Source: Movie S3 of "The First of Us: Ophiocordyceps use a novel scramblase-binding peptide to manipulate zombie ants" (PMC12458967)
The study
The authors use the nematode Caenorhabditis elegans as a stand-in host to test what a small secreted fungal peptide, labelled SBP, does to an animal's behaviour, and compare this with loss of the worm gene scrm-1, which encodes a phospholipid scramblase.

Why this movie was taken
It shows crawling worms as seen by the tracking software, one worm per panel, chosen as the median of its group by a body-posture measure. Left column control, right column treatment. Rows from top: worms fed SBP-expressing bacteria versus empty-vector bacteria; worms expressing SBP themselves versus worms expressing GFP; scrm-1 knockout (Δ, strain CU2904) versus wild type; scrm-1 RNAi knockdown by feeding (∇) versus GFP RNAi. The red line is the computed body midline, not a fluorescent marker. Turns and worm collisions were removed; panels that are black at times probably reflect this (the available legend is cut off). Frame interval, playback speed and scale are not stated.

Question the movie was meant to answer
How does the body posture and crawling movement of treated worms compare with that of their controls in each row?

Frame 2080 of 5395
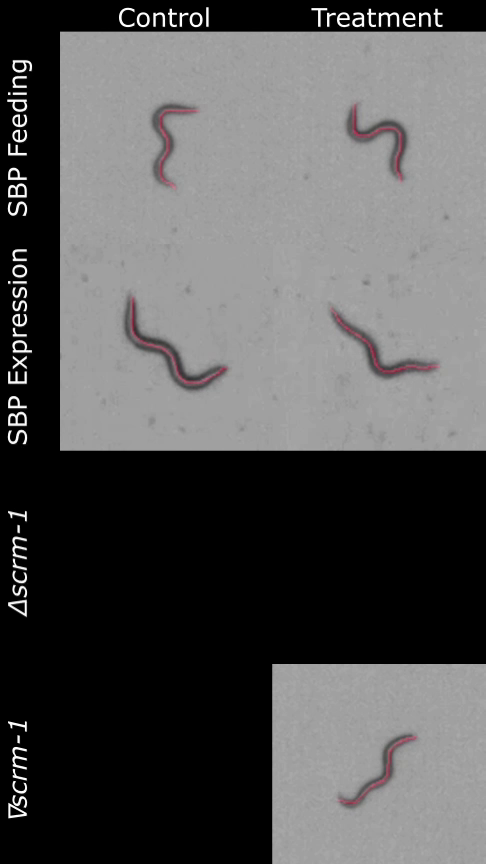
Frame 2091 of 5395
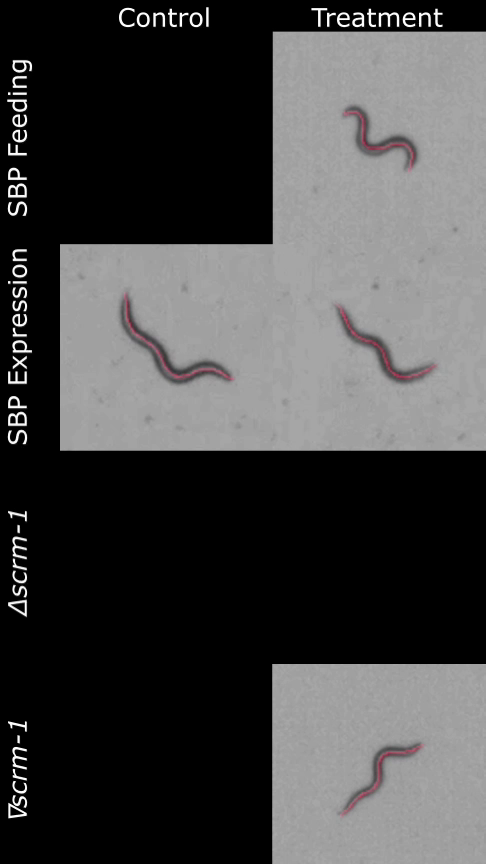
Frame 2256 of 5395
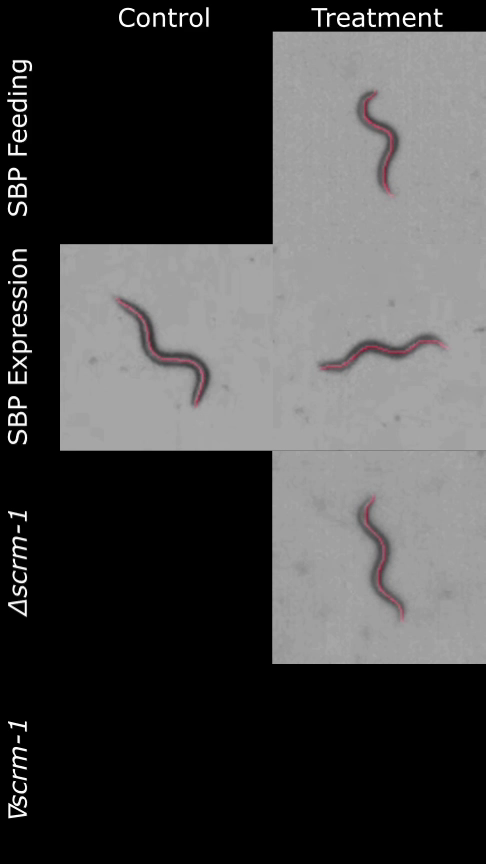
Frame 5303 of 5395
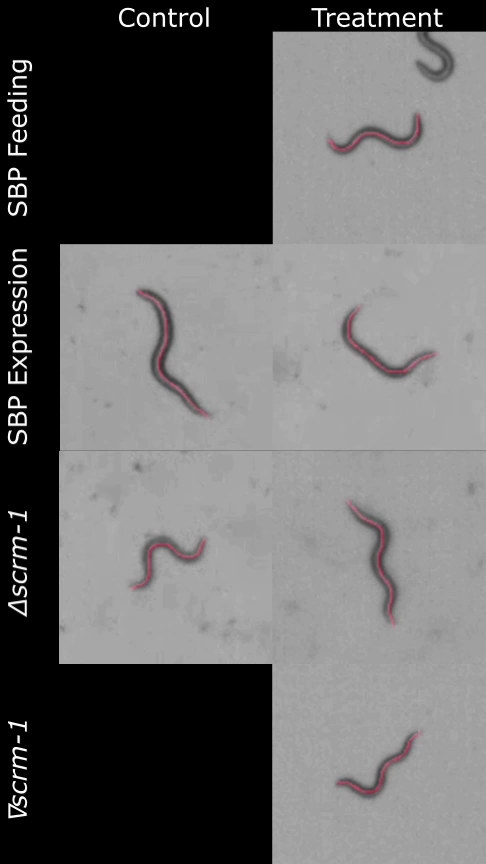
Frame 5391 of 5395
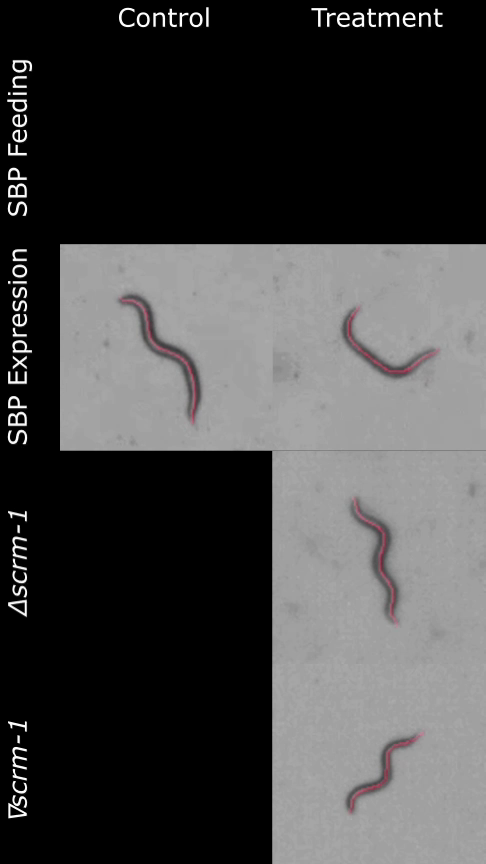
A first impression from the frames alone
Four treated worms slow or pause at nearly the same point in the track, while visible controls keep moving. Seen: by the notes, low activity begins near frame 3800 (knockout), 3900 (SBP-expressing), 3950 (knockdown) and 4000 (SBP-fed). Two worms recover and two stay paused to the end. At 5303 and 5391 the SBP-expressing worm keeps the same C and the knockout nearly the same wave, while the GFP control changes posture. Established: C. elegans enters quiescent states, and the stop neuron RIS can halt movement while tone is kept (PMC6736843). Inference: SBP exposure and scramblase loss might both lower the threshold for a time-dependent behavioural arrest, so the effect would be on state and not on gait. The close onsets could instead reflect time on the plate, starvation or handling. Controls are often hidden, the GFP-RNAi control is absent, and each group has one worm.

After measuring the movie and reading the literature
Four treated worms slow after four minutes
About four minutes into what appear to be six-minute recordings, 4 of 4 example worms exposed to a fungal peptide or lacking its target slowed or nearly stopped, but only 1 of 4 control worms was well visible just then, so this may be chance or the wearing-off of handling.

The decisive test, slow bouts in all worms of each group, could not be run: the deposited videos were out of reach, and this movie shows one worm per group. The cause is therefore untested.

What is seen is slowing in 4 of 4 treated worms. I scored how much each outline changed between kept frames. The knockout falls to a tenth of its earlier activity at frame 3556, the SBP-fed worm to a third at 3799, the knockdown to a fifth at 3862 and the SBP-expressing worm to a fifth at 3943. At 15 frames per second, inferred from 6-min recordings, that is 237-263 s. Fed and knockdown worms recover; the other two stay slow to the end. No kept frames are repeated.

Two parts are weaker than reported. The timing is only roughly shared: a second measure spreads the onsets over 1026 frames, from 2962 to 3988. And controls are scarce. At frames 4000-4500 only 1 of 4, the GFP worm, has more than ten usable samples; it keeps moving. Two controls only just miss the slow limit of 0.2, at 0.202 and 0.209. Still, no control has a long bout below 0.15; treated runs last 17-124 s.

The form differs too. The fed worm keeps sending waves down its body about four times slower, and three worms nearly stop. One end of the knockout, by eye the head, swings while its mid-body is nearly still. That resembles awake dwelling more than a RIS stop, which inhibits head movement.

My preferred reading, an inference, is fading arousal after handling. Mechanical stimuli raise speed for minutes, awake larvae switch between active and quiet states, and two treated worms were already slowing from about frames 2280 and 2600. Blanking turns and collisions keeps still worms in view and removes active ones. Earlier entry to slow states after SBP or scramblase loss is not excluded (0.2).

The paper reports posture pooled over time, in Fig 4 and fig. S4, without speed or pauses. Slow samples lower the two-mode radius by 45% in the knockout, 30% in the expressing worm, 27% in the knockdown and 4% in the fed worm. But with active samples only, treated worms stay lower in 3 of 4 pairs, and the knockdown pair is reversed, so pausing is at most a contributor here.

The next step is to score the 512 deposited videos against recording time, restoring blanked frames. Equal slow bouts in controls would end the treatment reading.

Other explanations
(1) SBP or SCRM-1 loss makes worms enter slow states sooner. For: 4 of 4 treated against 0 of 3 late-visible controls; GRK-2 in sensory neurons suppresses movement quiescence (PMC9886303), so a sensory route is possible. Against: one worm per group, chosen on posture; only 1 of 4 controls well sampled at 4000-4500; the paper's knockout and knockdown posture effects are not significant (p 0.345 and 0.613). About 0.2.
(2) Visibility bias: turns and collisions are blacked out and a still worm makes neither, so it stays in view (203 control against 618 treated samples after 3800). GFP-RNAi was slowing (0.06-0.1) shortly before its last frames. It explains poor control data, not the treated slowing; part of the best explanation.
(3) Larval lethargus in the fed and RNAi worms, recorded 30 h after L1 arrest. Against: vigorous crawling first, and waves continue in the fed worm. About 0.06.
(4) RIS-driven stop (PMC6736843): posture frozen, head movement inhibited. Against: fed waves continue, the knockout's end swings. For: three worms nearly stop; the residual motion I measured at the ends may partly be midline jitter, and head and tail were not labelled. About 0.05.
(5) Stage or size mismatch: outline area knockout 1970-2056 against wild type 1447-1500, expressing 1681-1832 against GFP 2456-2490. About 0.05.
(6) Playback or rendering fault: no duplicates among kept frames; ends keep 17-30% of their activity and the mid-body 12-15%, unlike a uniform time-stretch. Only every 9th frame was available. About 0.02.

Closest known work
Nearest opened: PMC3699835: wild-type larvae switch abruptly between active and quiet wakefulness, front of the body least quiet. Same: abrupt state change. Differs: fed in chambers, epochs of 1-100 min, no SBP or scramblase. PMC6162336 (opened): mechanical arousal raises speed for minutes; differs: tap, no pausing studied. PMC9886303 (opened): grk-2 mutants show more movement quiescence; differs in gene and assay. PMC6736843 (opened): RIS stop neuron; differs because head motion is inhibited. PMC3818405 (opened) and PMC4814519 (opened): off-food and food-dependent movement; passages returned said nothing on pausing at four minutes. Not opened: PMC5244558 (abstract opening), inactivity periods explain atypical postural patterns; PMC8568293 and PMC11237121 (abstract openings), small cysteine-rich fungal proteins acting on C. elegans. Searches for scramblase with locomotion or quiescence showed nothing on scrm-1 and pausing. Left as new: only the description of late slowing in these four worms.

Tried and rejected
Rejected: duplicated frames; one rendering slowdown across panels (GFP moves in the same frames); arrest in all four (fed waves continue); RIS quiescence as a full account. Mixed: straightening as the reason for low radius. Tangent-angle spread, active to slow, rises in the expressing worm (0.497 to 0.782), is flat in knockout (0.595 to 0.607) and knockdown (0.582 to 0.57) but falls in fed (0.664 to 0.562); in GFP-RNAi total curvature itself fell when slow (0.617 to 0.371, 7 samples). Controls also show weak changes: empty-vector 0.609 to 0.545 at 3322, GFP 0.367 to 0.237 at 4996, wild type 0.446 to 0.346 at 604 (R2 0.06-0.13). Positive control: the same score separates visible crawling (0.25-0.6) from the visible C-shaped stop (0.02-0.05). Not testable: other worms, real time stamps, translation speed, arousability.

